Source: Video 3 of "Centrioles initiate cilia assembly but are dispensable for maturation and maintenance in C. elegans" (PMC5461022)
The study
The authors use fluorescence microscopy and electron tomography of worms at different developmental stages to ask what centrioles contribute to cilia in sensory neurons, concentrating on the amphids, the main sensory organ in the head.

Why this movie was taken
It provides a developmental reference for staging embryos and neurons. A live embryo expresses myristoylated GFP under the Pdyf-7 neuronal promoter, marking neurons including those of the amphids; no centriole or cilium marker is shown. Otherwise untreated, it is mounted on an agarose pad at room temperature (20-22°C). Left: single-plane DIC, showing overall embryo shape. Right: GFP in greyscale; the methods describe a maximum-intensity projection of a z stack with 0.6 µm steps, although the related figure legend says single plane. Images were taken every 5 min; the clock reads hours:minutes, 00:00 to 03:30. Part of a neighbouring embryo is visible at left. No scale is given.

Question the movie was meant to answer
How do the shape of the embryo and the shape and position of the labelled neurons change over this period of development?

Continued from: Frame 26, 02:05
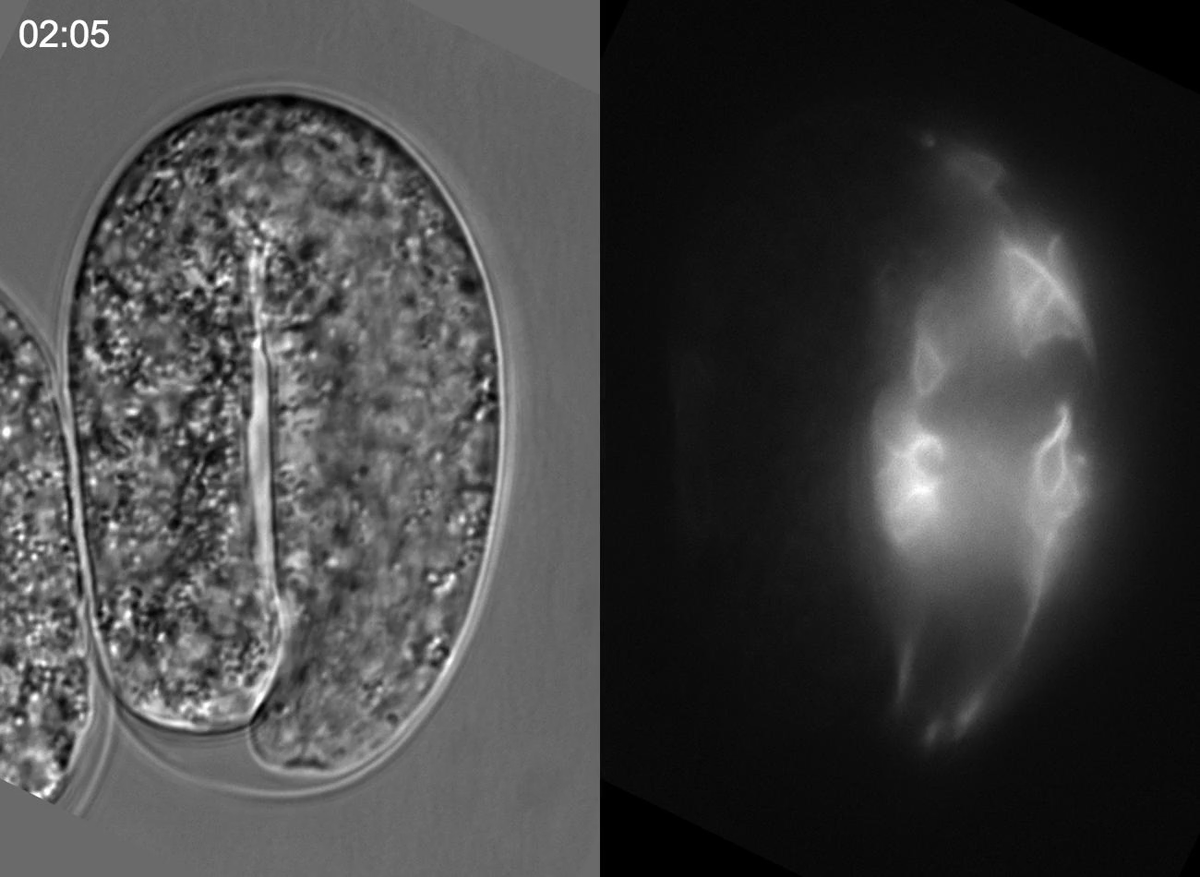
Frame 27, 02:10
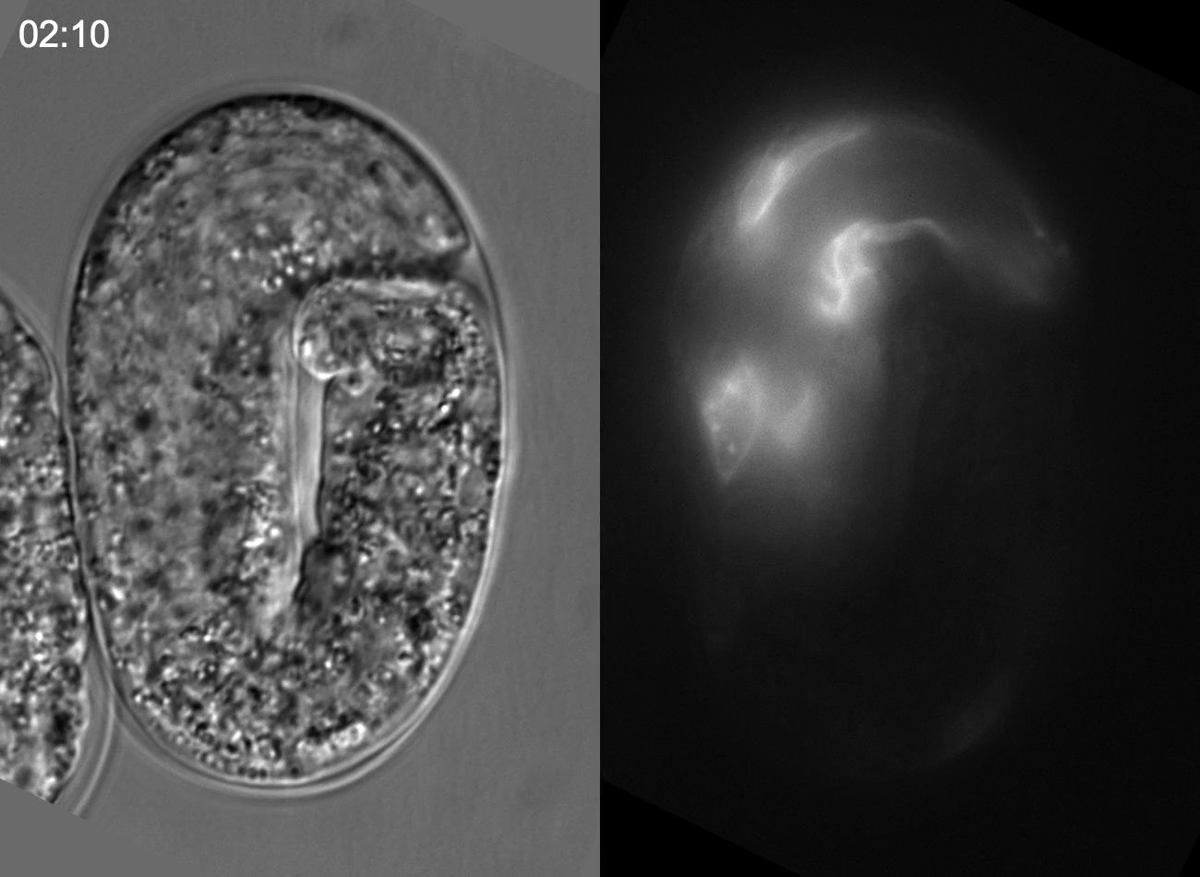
The embryo turns around again within five minutes. Its head, pointed toward the opposite end at 02:05, now arches across the front of the shell with the nose bent down against the wall and a blunt, granular part of the rear body just beneath it. That part is probably a bend rather than the tail, because it lacks the bright labelled cells the tail carried there at 01:50. Such repeated repositioning fits strong body-wall muscle activity, while the body, now looped round most of the shell, is probably past two-fold.

The bend shows how the dendrites cope. Neurons on the inner side send out one continuous, kinked process toward the nose, whereas those on the outer side send a smooth one along the curve, with small bright spots near the tip. Bending probably leaves slack on the inside and tension on the outside, as expected if cell bodies and tips are both held in place. This supports anchored dendrites but does not prove it.

A rear group now contains bright puncta, possibly intracellular membranes. The tail neurons remain unidentified; a faint patch along the rear body resembles the trunk outline seen at 01:50, so it is probably not the tail.

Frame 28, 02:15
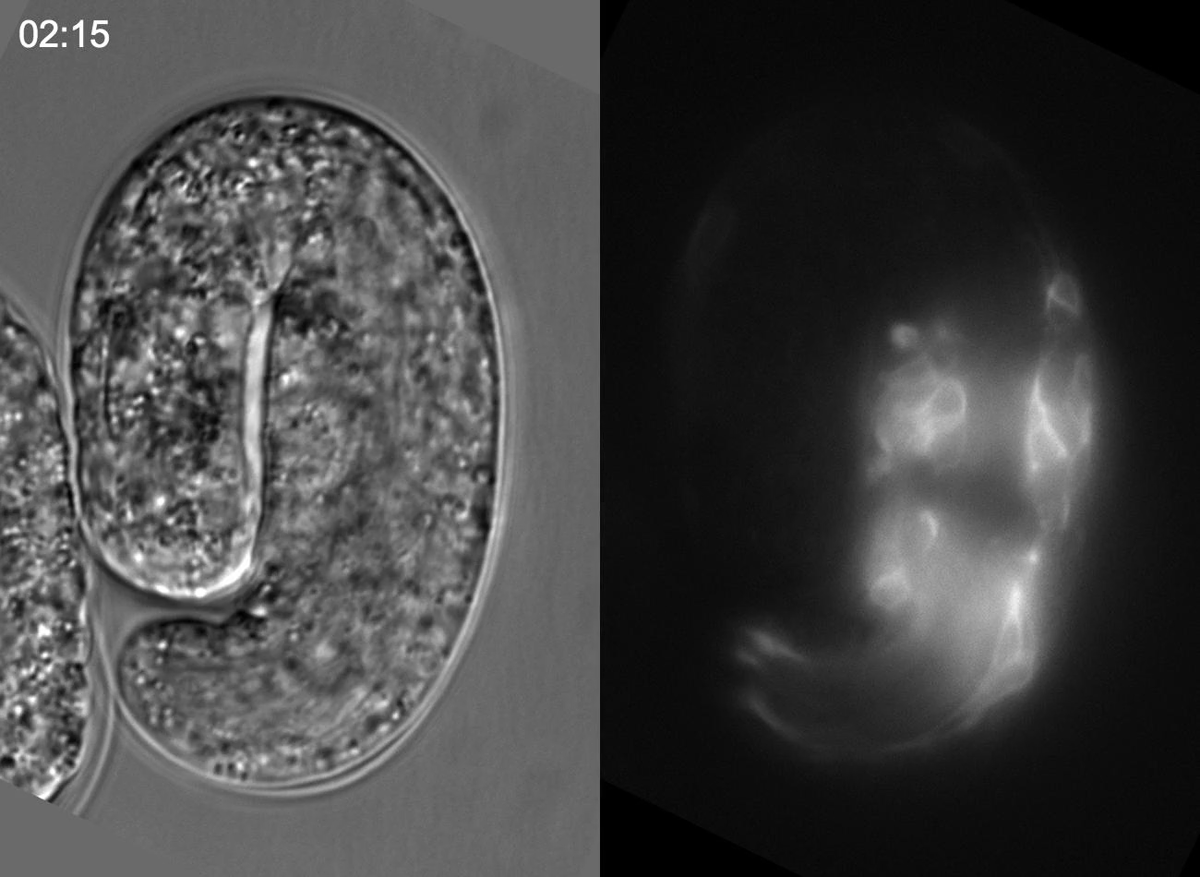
The embryo reverses again within five minutes, its nose now curled toward the opposite end of the shell, beside the blunt bend of its granular rear body. Repeated turns this fast keep pointing to muscle contraction rather than epidermal squeezing. Any net lengthening is hidden by the new posture.

The view shows how the head neurons are organized: paired groups lie at two levels, one behind the other, with individual cell bodies outlined by membrane GFP. From the outer front group, a smooth process follows the outside of the bent head almost to the nose, where two sets of short, bright streaks mark probable dendrite endings. Endings remaining at the nose through such bending support anchorage, though neither they nor cilia can be identified individually.

The rear outer group tapers forward into a strand reaching toward the front group. This partly restores the rear groups as amphid candidates, with dendrites perhaps running forward past other sensory neurons. A separate labelled cell farther back remains unidentified.

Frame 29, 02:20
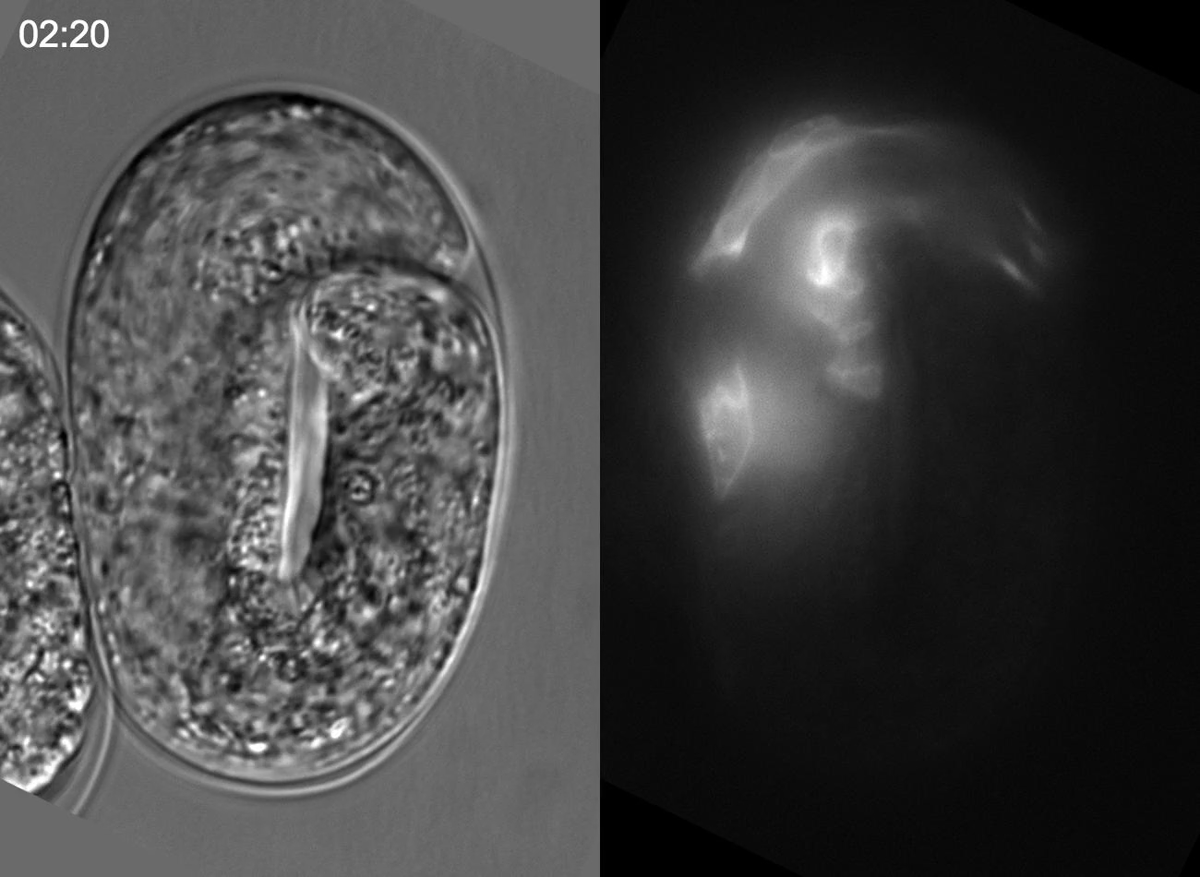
The embryo swings its head back to the front of the shell within five minutes, arching it over until the nose sits against the blunt, granular bend of its rear body. Yet another fast reversal fits muscle contraction, while any slower lengthening remains hidden by the posture.

The head neurons deform with the bend. On the outer side, the front group is drawn out along the curve and sends a long process toward the nose; on the inner side, cell bodies look crowded and pleated, probably compressed. Short, bright streaks again lie at the nose, aligned with the head's long axis, so the probable dendrite endings have travelled with it through another full turn. This adds support for anchorage, although the outer process fades before reaching them.

The rear outer group is now a spindle tapering at both ends, and its strand toward the front group is no longer resolved, so its amphid identity remains open. The tail neurons are still unidentified.

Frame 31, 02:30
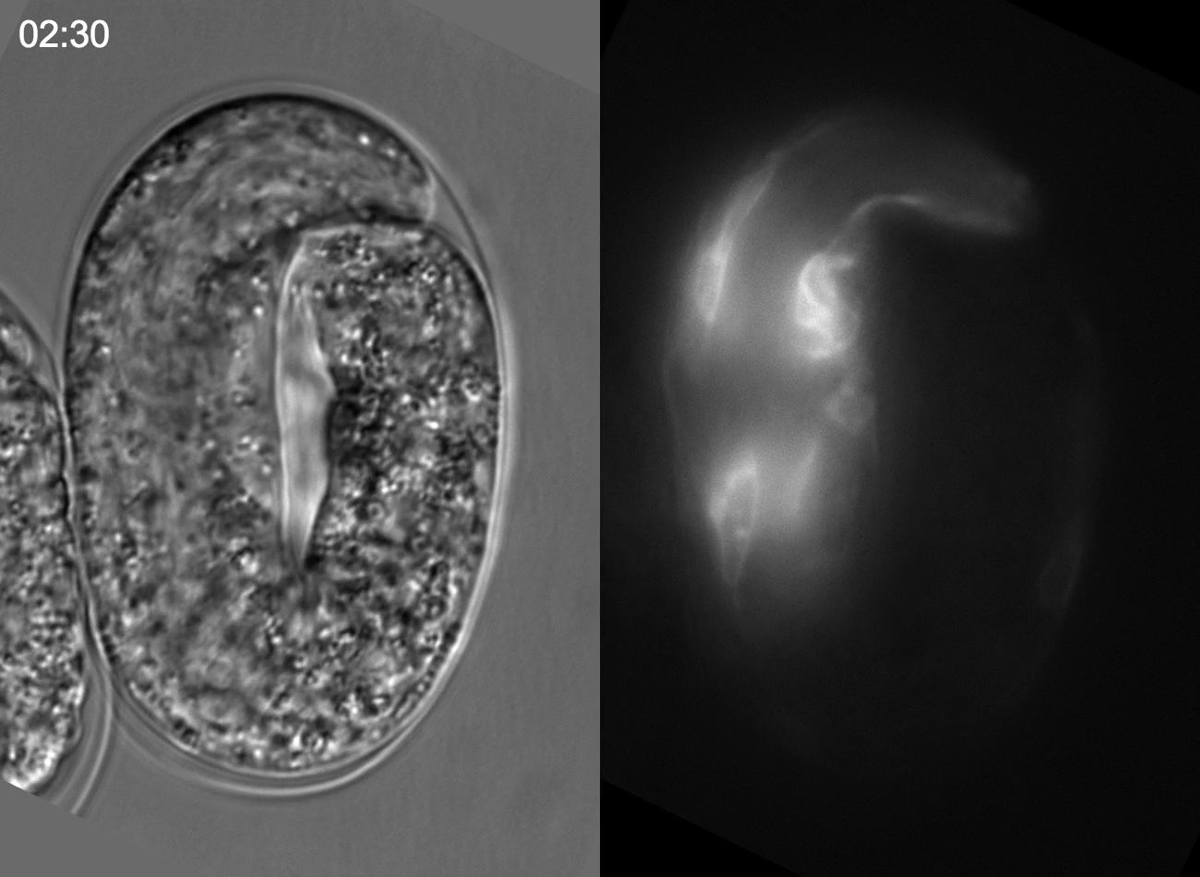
The embryo keeps its head arched over the front of the shell at all three time points, but it slides slowly backward along its loop rather than holding still. The nose withdraws along the bend of the rear body by about a tenth of the shell's length, and the front neuron groups shift back by a similar amount. The head looks narrower where it arches, probably because a thinner, more anterior part now lies there. Streaked texture at 02:25 shows the body moving, so muscle activity is the likely driver, and slower elongation cannot be separated from it.

The dendrites are better displayed rather than clearly longer. The inner front group sends a continuous process around the bend to the nose, about a third of the shell's length, and the outer group narrows into a spindle with a fine forward process. Cell bodies and nose endings move back together, which fits dendrites carried along with the head while held at both ends, but is not evidence of new stretching.

The rear group is triangular at 02:25, then tapers backward beside a fainter partner, perhaps its opposite-side counterpart. A faint cell outline with a long strand along the returning body arm resembles the trunk outline seen at 01:50 and need not be a tail neuron.

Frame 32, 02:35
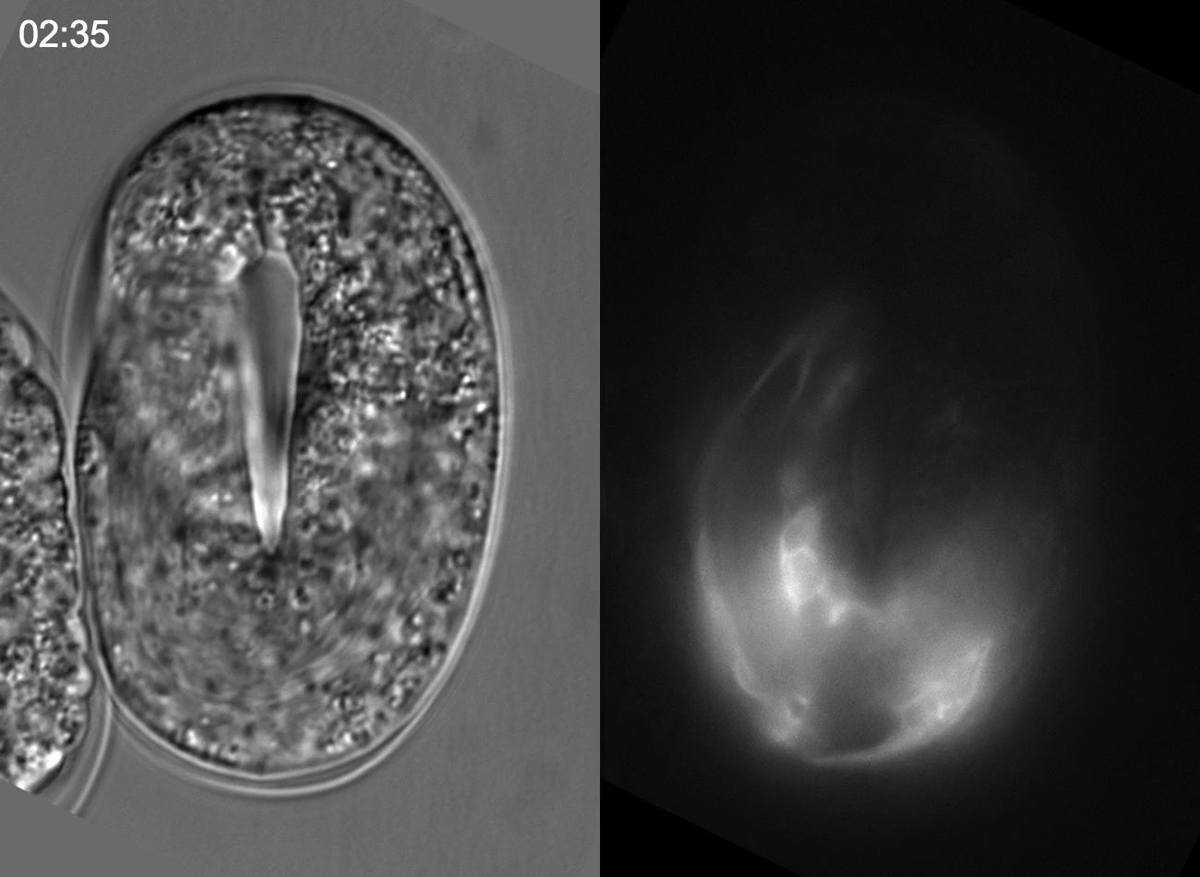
The embryo slides backward along its own loop within five minutes. Its head leaves the front of the shell and now lies along one side with the nose pointing forward, while the neuron-bearing region behind it bends round the opposite end and granular body fills the front. The order of parts around the shell is kept, so this looks more like a reverse slide than a flip. Muscle contraction is the likely driver, since epidermal squeezing is too slow, though rolling probably contributes.

The dendrites travel with the head. The outer side carries a long, thin, nearly continuous process to the nose, where a second fine process converges with it beside a short streak, fitting bundled endings still held there. The inner front group sits about as far from the nose as before, so this interval adds no clear evidence of lengthening.

The rear groups now occupy the bend, linked along its outer edge by a smooth strand that could be passing dendrites, an axon or stretched cell membranes. A faint patch in the returning body arm cannot be identified as tail neurons.

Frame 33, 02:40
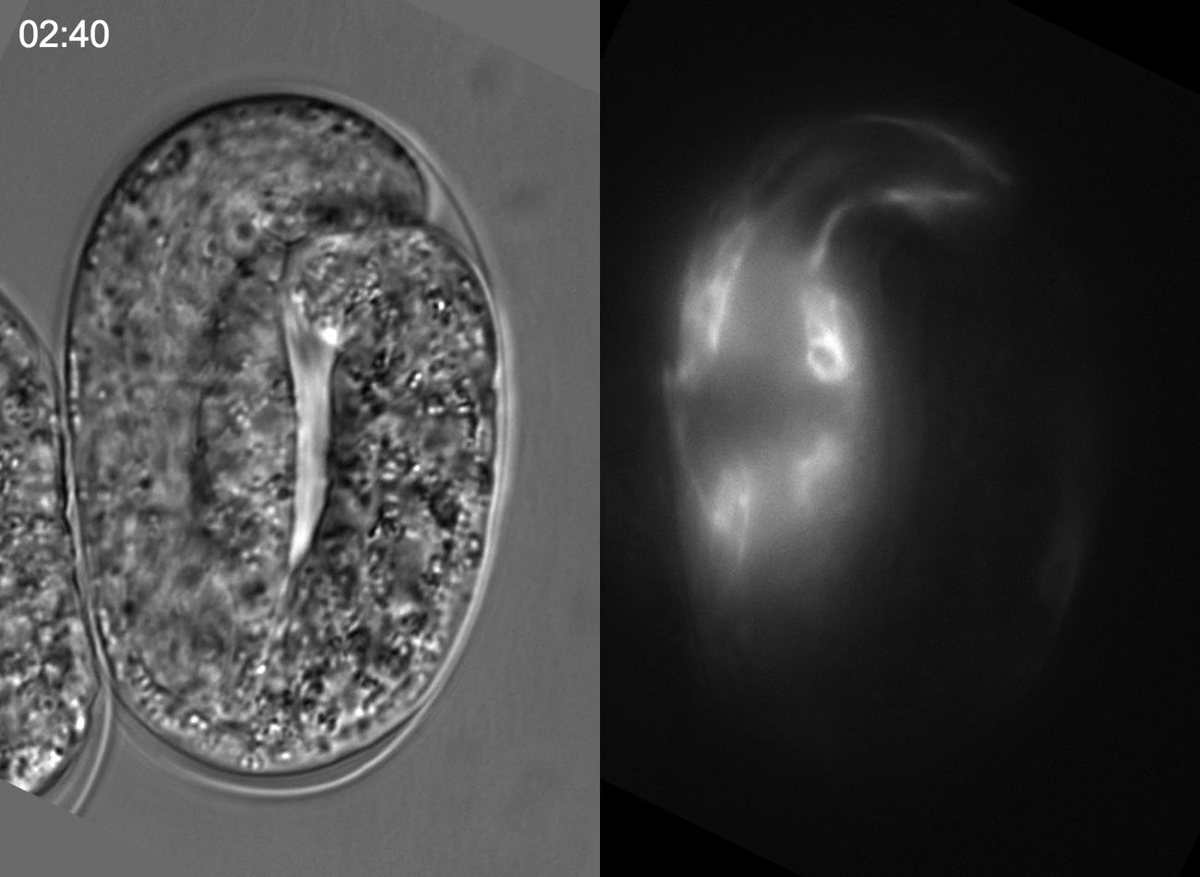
The embryo slides forward along its loop within five minutes, undoing the backward slide. Its head again arches over the front of the shell, with the nose beyond the blunt, granular bend of the rear body, and the neuron groups leave the opposite end and line up along one side. Travel both ways along the same path fits body-wall muscle contraction.

The view gives the clearest two-sided picture of the dendrites so far. Each front group sends a process to the nose, smooth on the outside of the bend and sharply curved on the inside, and the two converge there. That supports anchored bundles, but the inner group lies about as far from the nose as before, so lengthening is not evident.

One front cell body appears as a bright ring, as expected for membrane GFP around an unlabelled interior. The rear groups now look paired. A fine strand links one of them to the front group, possibly a passing dendrite. The faint spindle-shaped cell in the opposite body arm, drawn out into a long strand, matches the outline seen there at 02:30; it is probably a trunk cell, because a similar one lay along the mid-body while the tail cells were still identifiable elsewhere.

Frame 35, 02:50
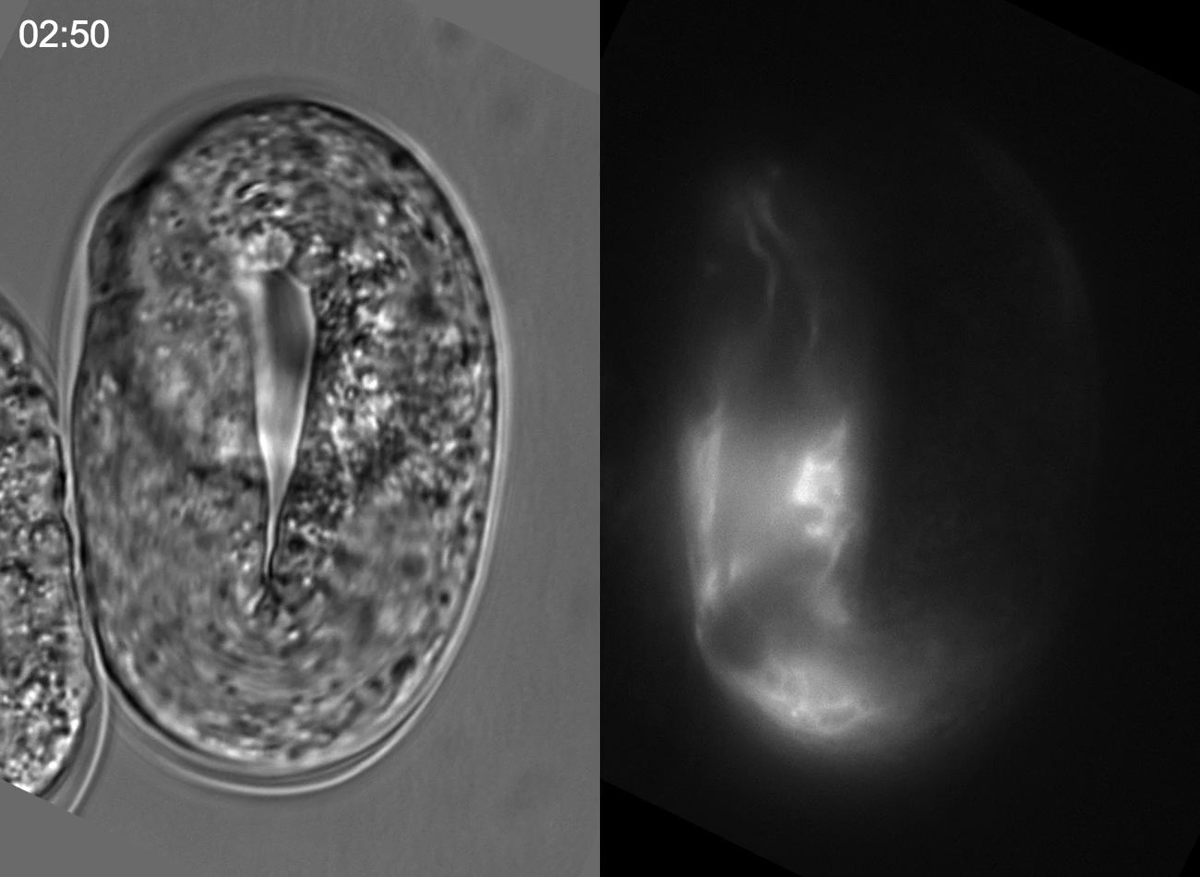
The embryo again slides backward along its loop, but only in the last five minutes; at 02:45 its head is still arched over the front of the shell, if anything slightly further forward. By 02:50 the nose has retreated to one side, the rear neuron groups have swung into the opposite end, and a faint strand in the returning body arm has shifted toward the front. That coordinated shift fits muscle-driven sliding of the whole body, and streaked texture suggests it is still moving.

At 02:45, membrane GFP outlines individual cell bodies in paired front and rear groups, with smaller labelled cells or fragments trailing behind one rear group. Bright patches at the nose are probably dendrite endings, although the processes leading to them are out of view.

At 02:50, the dendrites run wavily toward the nose. Backward sliding has probably shortened the head and left slack in processes held at both ends, which supports anchorage. Their span shows no clear growth.

